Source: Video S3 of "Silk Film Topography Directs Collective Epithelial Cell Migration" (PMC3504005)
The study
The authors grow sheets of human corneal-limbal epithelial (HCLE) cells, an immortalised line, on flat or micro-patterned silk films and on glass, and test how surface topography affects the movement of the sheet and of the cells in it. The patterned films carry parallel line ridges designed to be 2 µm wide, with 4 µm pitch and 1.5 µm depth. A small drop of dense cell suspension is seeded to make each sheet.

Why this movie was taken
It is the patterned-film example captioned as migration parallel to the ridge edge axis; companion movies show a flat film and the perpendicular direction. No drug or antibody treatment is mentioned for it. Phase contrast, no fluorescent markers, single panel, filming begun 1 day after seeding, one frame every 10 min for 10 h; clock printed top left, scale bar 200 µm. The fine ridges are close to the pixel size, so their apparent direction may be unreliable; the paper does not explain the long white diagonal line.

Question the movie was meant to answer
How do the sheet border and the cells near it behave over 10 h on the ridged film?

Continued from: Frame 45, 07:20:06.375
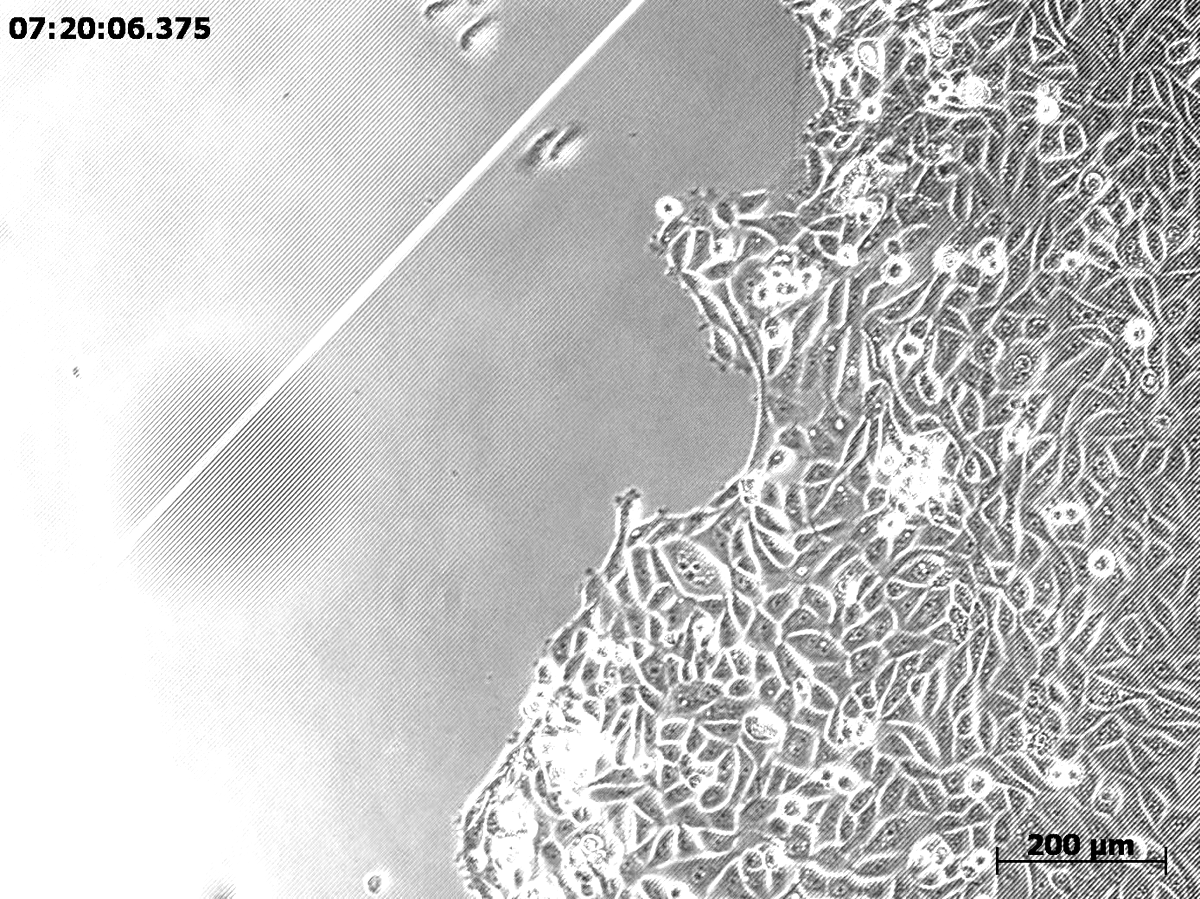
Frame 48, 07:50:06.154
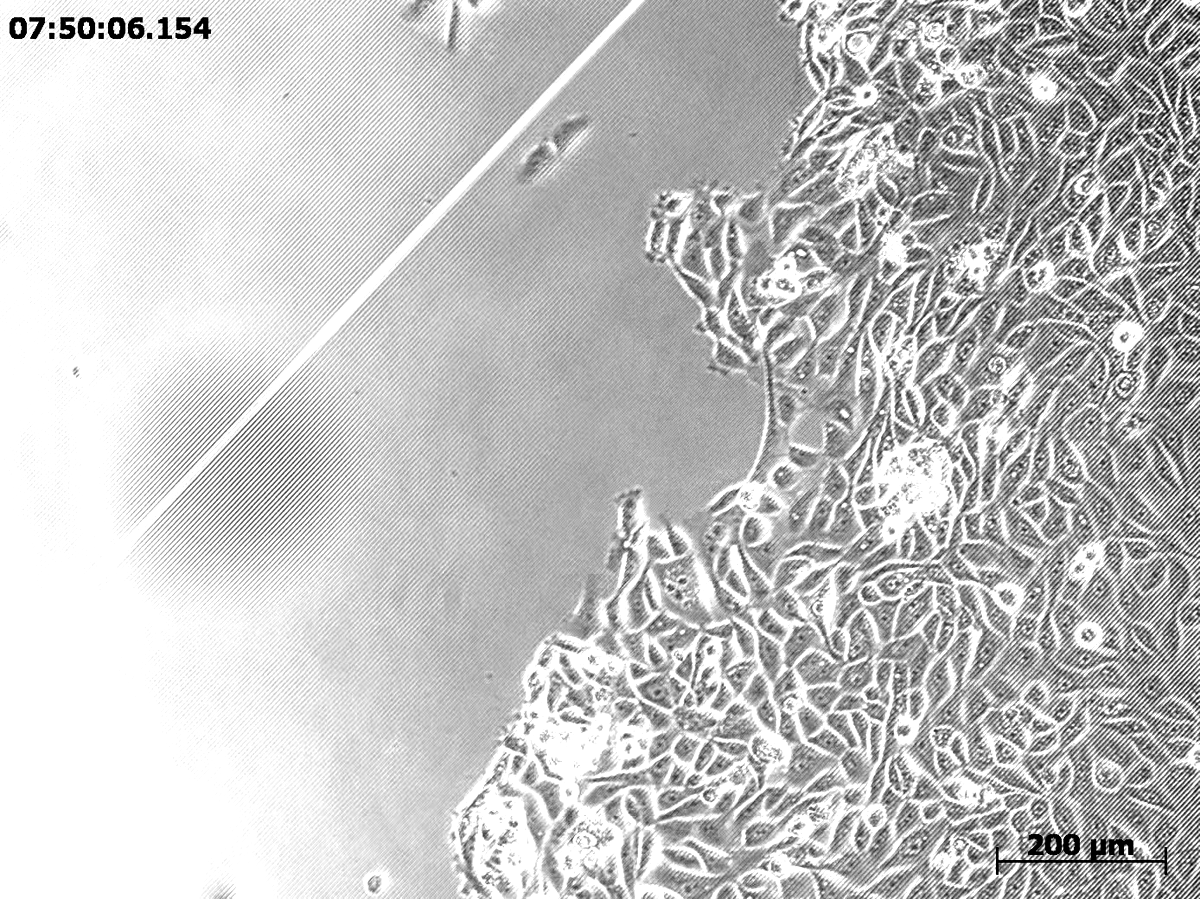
The sheet's margin is under enough strain to give way locally. On the notch's lower side, the smooth rim breaks up within about 10 minutes midway through the interval: its cells recoil into separate, thick-edged spindles, leaving the projection standing out, and the shoulder below also pulls back, leaving thin spikes. The remaining arc moves inward about 10 µm, and a clear patch behind it sharpens, either a gap opening between cells or a very thin cell. Contraction outpacing adhesion could explain all this, though neither is measured. So the rim is less stable than its recent persistence implied.

The border above the bulge still gains about 15–20 µm, and the round cell at the bulge's tip disappears into a flatter margin.

Behind the notch, one round cell becomes two-lobed within 10 minutes and then flattens; farther back, another divides while its neighbour rounds up. On open film, the side-by-side spindles slide end-to-end along the ridges, the clearest guidance-like behaviour so far, but the other pair has a process angled away from them.

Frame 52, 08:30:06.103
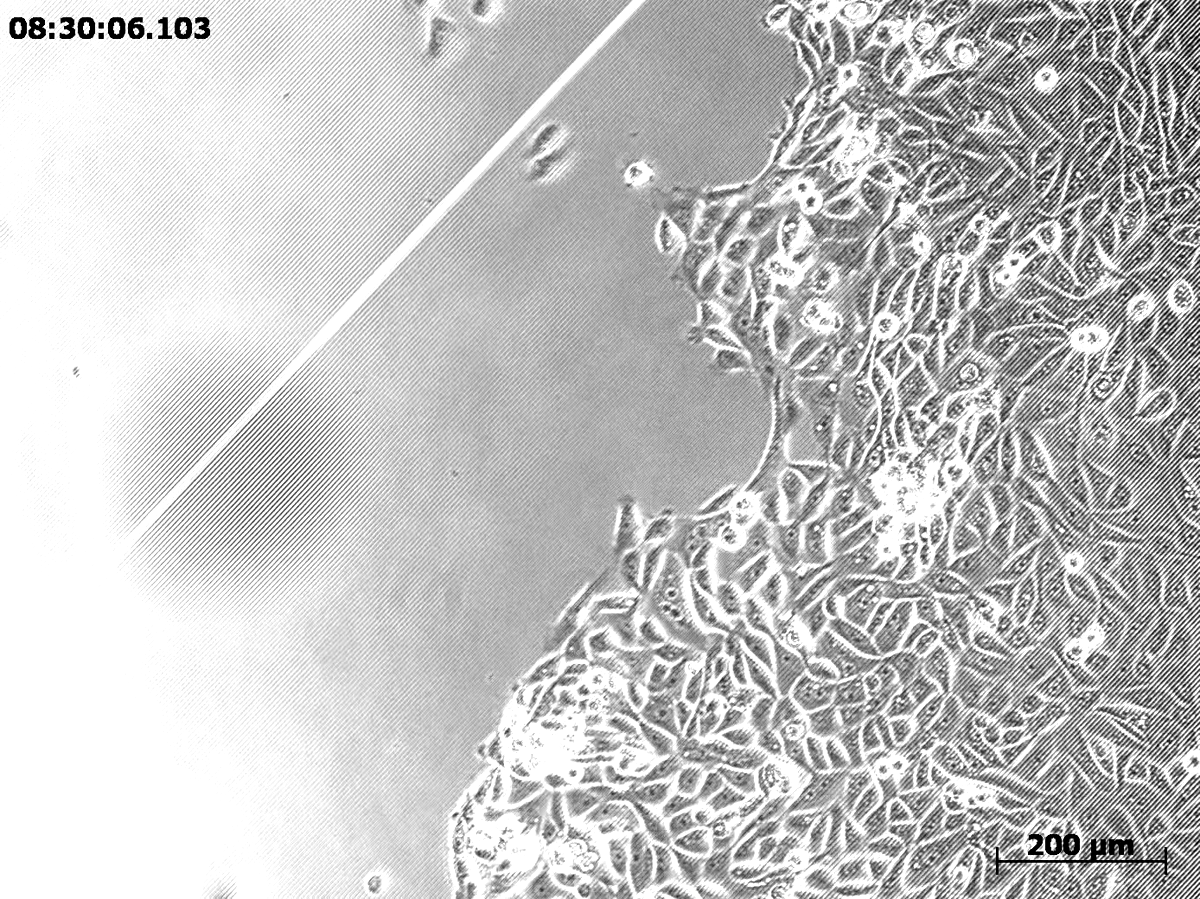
The sheet repairs its strained margin quickly. On the notch's lower side, the separated spindles become flatter cells joined along a smooth edge within about 30–40 minutes, and the shoulder below advances along a thin, straight rim. The rupture I described was therefore temporary. The notch arc is still nearly fixed, and the clear patch behind it keeps the plain look of open film, favouring a gap bridged by the arc.

The border above the bulge gains roughly 25 µm, but the bulge's tip draws back. A cell there rounds within 10 minutes and is left outside, touching a thin strand; it is probably losing adhesion or entering mitosis. The large clump behind the notch loosens into individual round cells without advancing, while a bright cell deeper in travels about 45 µm outward.

Behind the bulge, two spread cells round within 20 minutes and are doublets by 40. On open film, the end-to-end spindles contract again, so their alignment is transient.

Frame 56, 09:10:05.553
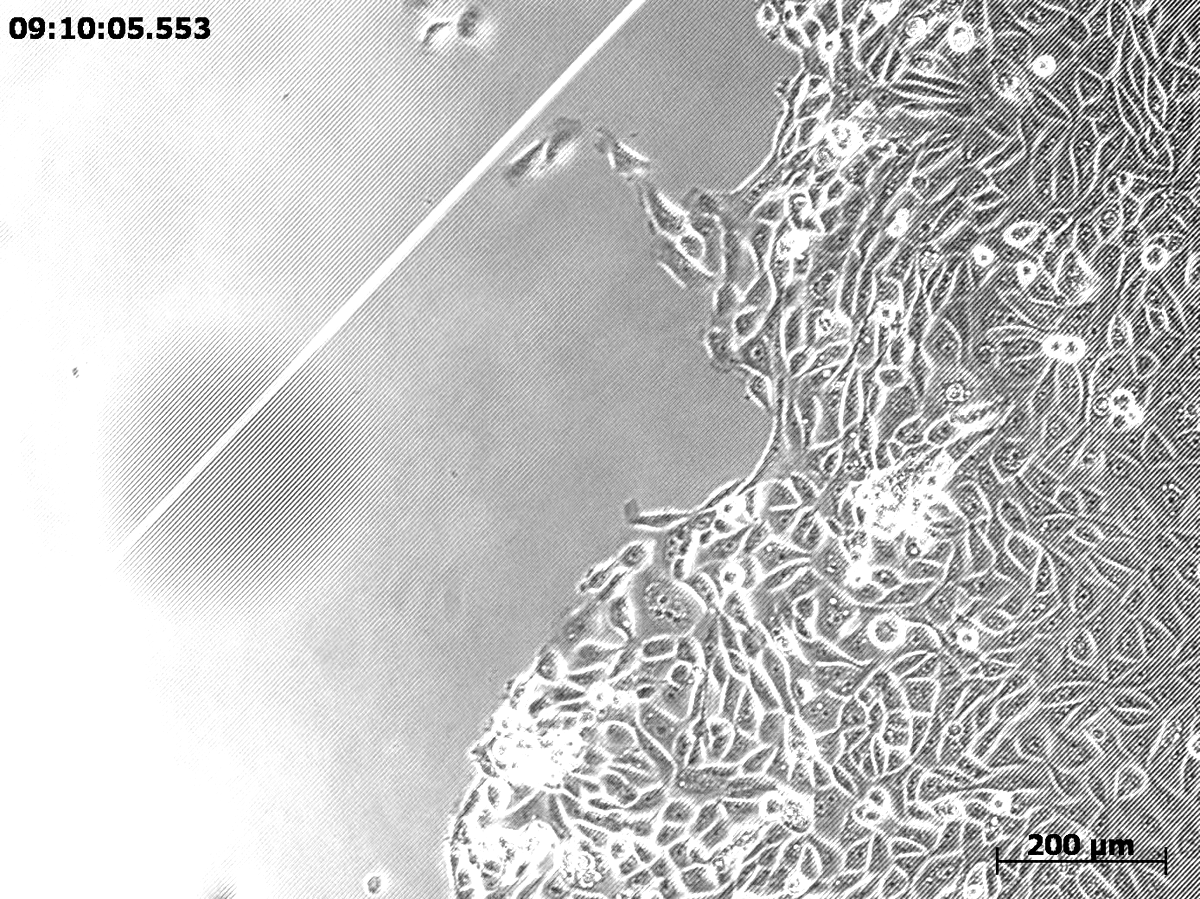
The sheet closes an internal gap while its notch still holds and a cell at its tip drifts free. Cells spread into the clear patch behind the notch arc, mostly within 20 minutes, and fill it by the end, supporting the gap reading. The arc barely moves.

At the bulge's tip, the round cell left outside puts out processes after about 20 minutes and respreads without visibly dividing, so it was neither dying nor in mitosis. It does not rejoin the bulge: it moves about 25–30 µm farther out, ahead of a tapered file of cells. Both it and the file lie across the apparent ridges, so ridges do not dictate their direction. On open film, the nearby pair re-elongates along the ridges. Below the notch, the straight shoulder rim breaks into separate cells again, so that repair was temporary.

Deep inside, long cells fan out from a round cell that becomes a doublet while moving about 30 µm outward; neighbours probably stay anchored to it by junctions. Nearby, an oval cell divides within 20 minutes, and below the clump another newly rounds up.

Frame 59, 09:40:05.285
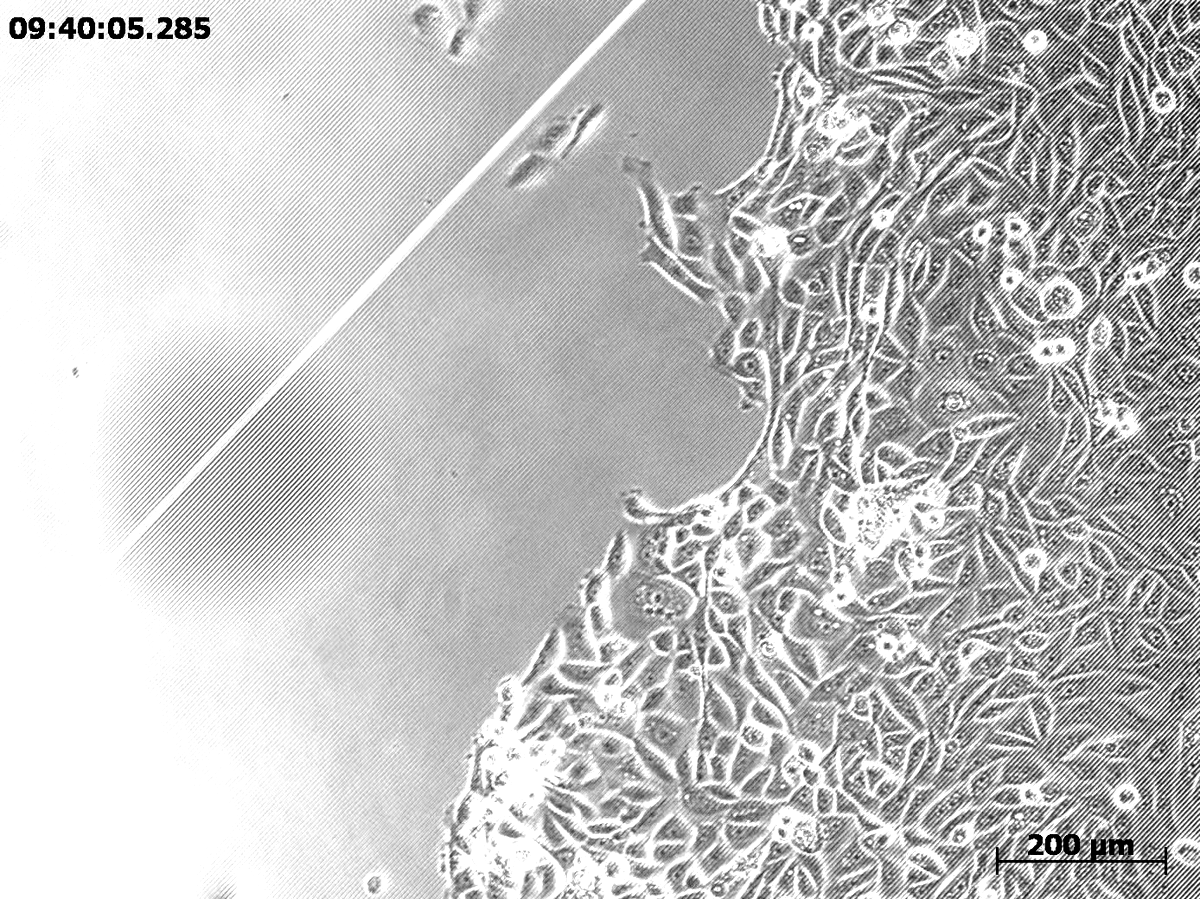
The sheet loses its straggler to the isolated pair on open film. The cell ahead of the bulge's tip rounds up within 10 minutes, then travels about 50 µm outward and by 30 minutes lies end-on or alongside the pair, elongated along the apparent ridges. It takes up that axis only once it is well clear of the file, consistent with guidance once sheet tension is released, although contact with the pair could also orient it. The file behind stays across the ridges.

The border elsewhere gains at most about 10 µm, and the notch arc persists. Below it, separate shoulder cells lengthen along the margin, probably under shared tension.

Proliferation continues: deep in the sheet, an oval cell rounds within 10 minutes and appears as a pair by 30; the round cell below the clump also becomes a doublet. The deep doublet noted earlier remains unflattened, so respreading times vary. Beside it, a large granular cell rounds up, either for mitosis or because it is unhealthy.

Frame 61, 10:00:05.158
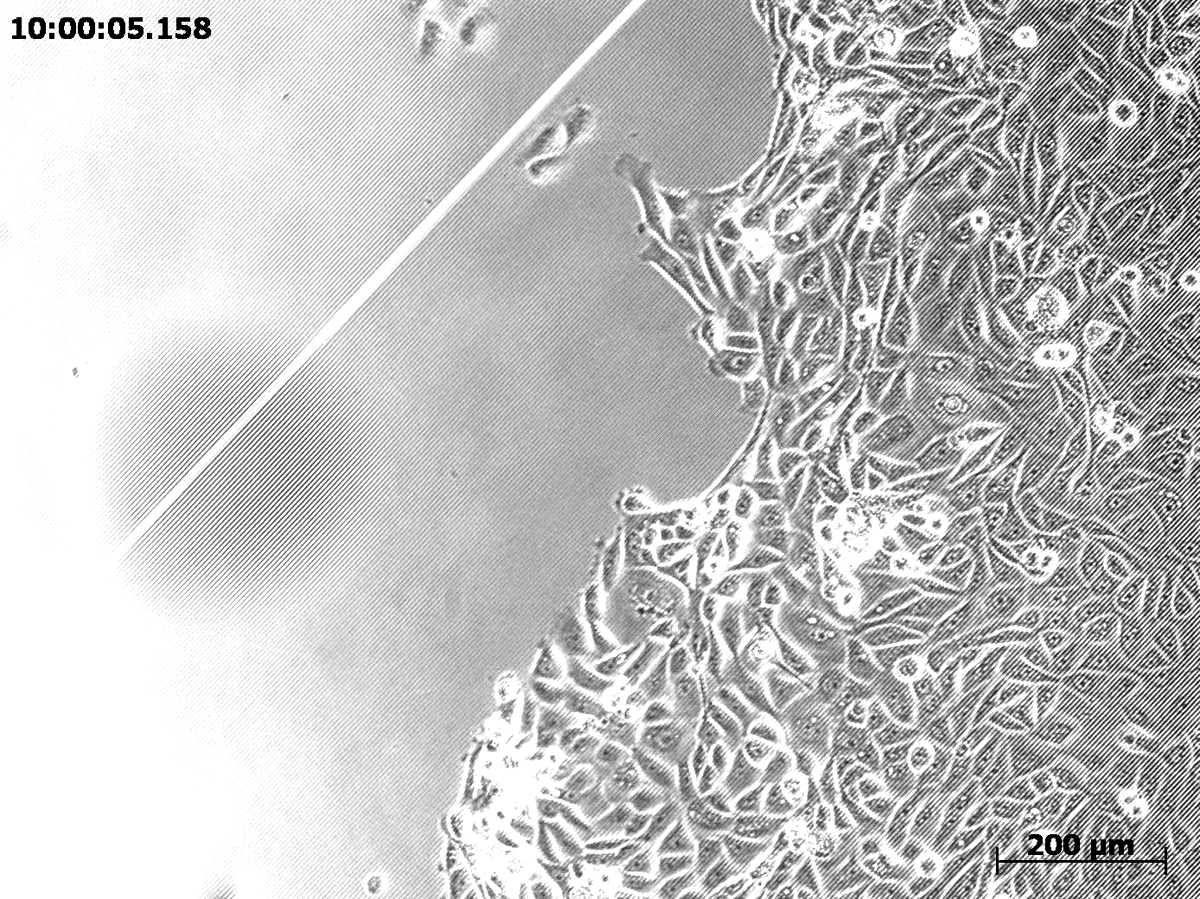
The sheet ends the movie still renewing itself faster than it advances. Its border gains at most about 10 µm in 20 minutes and the notch arc holds, while the clump behind it shifts about 20 µm outward. Cells at the notch's lower corner become rounder and bright-edged, probably crowded or contracting beneath the smooth rim. The margin above the bulge tightens into a thin concave arc.

Two round cells, one near the upper interior and one beyond the clump, become doublets, while the pair below the clump flattens. The deep doublet stays rounded, and the large granular cell beside it also stays round without dividing, becoming only slightly smaller, so neither mitosis nor poor health is settled.

On open film, the former straggler and the pair contract into a compact, curved group, so their ridge alignment was again temporary. Across the 10 hours, outward crowding and cell-cell tension probably shape the uneven border, which advanced mostly across the apparent ridges. Yet cells behind the bulge and shoulder at times streamed along them, so ridges may still ease movement along one axis.

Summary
The cells act as a cohesive sheet: border cells spread outward while cells behind divide, crowd and pass tension through contacts. At 00:00 the margin was ragged, with rounded cells heaped in places. By 02:40 the interior was a tighter mosaic, and mitotic cells rounded, divided and often respread within 10–30 minutes.

Advance was uneven. After correction for a small field shift, the upper bulge gained about 200 µm in 10 h, the lowest lobe about 100 µm and the notch about 65–80 µm, nearly all of the notch's gain before 07:20. The deep layer moved about 20–30 µm per 30 minutes early on, faster than the border in front of it.

The sheet stretched as its parts separated: spindle cells lined the notch by 05:10 and a smooth concave arc by 07:20. From about 05:10 to 08:30 the layer parted behind the notch, streaming toward the upper border behind the bulge and toward the lowest lobe behind the shoulder. Part of the rim broke at 07:30–07:40 and rejoined by 08:30. A cell left outside the bulge joined an isolated pair by 09:40. By 10:00 a second concave margin lay above the bulge. Contractile tension probably shapes these arcs, but actin was not imaged.

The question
The movie answers partly. It clearly shows a border that advances as a connected but uneven front, with lobes outrunning a notch (00:00, 02:40, 05:10, 07:20, 10:00). Cells near it crowd, lengthen along the margin, project, retract, divide and respread; few leave.

The ridge direction looks reliable: the ridges repeat every 4.3 µm, close to the designed 4 µm, and run parallel to the long white line. The border itself lies within about 15° of them on average, so the front, and especially the bulge tip, advanced mostly across the ridges despite the caption. In the companion captioned perpendicular, the ridges run the same way in the image but the front advances mostly along them. The two captions may be interchanged or may describe the border's orientation.

The front here averaged only about 110–130 µm in 10 h, against roughly 400 µm in each of the flat-film and companion movies. That would fit ridges slowing a front that crosses them, but with one sheet each and different starting borders, sheet-to-sheet variation could explain it equally well.

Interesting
1. A bright clump behind the notch, probably the same one throughout, moved about 300 µm outward while the notch gained about 65–80 µm. The opposite streams on either side show that part of the layer was diverted along the ridges and border; the rest may have been compressed or overridden. Fairly certain for the diversion, not for its cause. Nuclear tracking with confocal sections would separate these.

2. The notch rim persisted, partly ruptured and re-formed, suggesting a shared contractile cable that holds the notch's shape. In other epithelia concave edges move by purse-string contraction and convex ones by crawling [PMC12527913]. Moderate confidence in tension, low in a cable. Test with live F-actin and myosin imaging, laser cuts and myosin inhibition.

3. Isolated cells repeatedly aligned with the ridges, then contracted, and the straggler aligned only once clear of the sheet. In other work, corneal epithelial cells on 2 µm silk ridges lay parallel to them after 72 h [PMC5736325], so alignment may still be developing here, or cohesion may mask it. Contact with the pair could also have oriented the straggler. Low confidence. Compare single cells and sheets on flat and ridged films, in both orientations, with and without cadherin blocking.

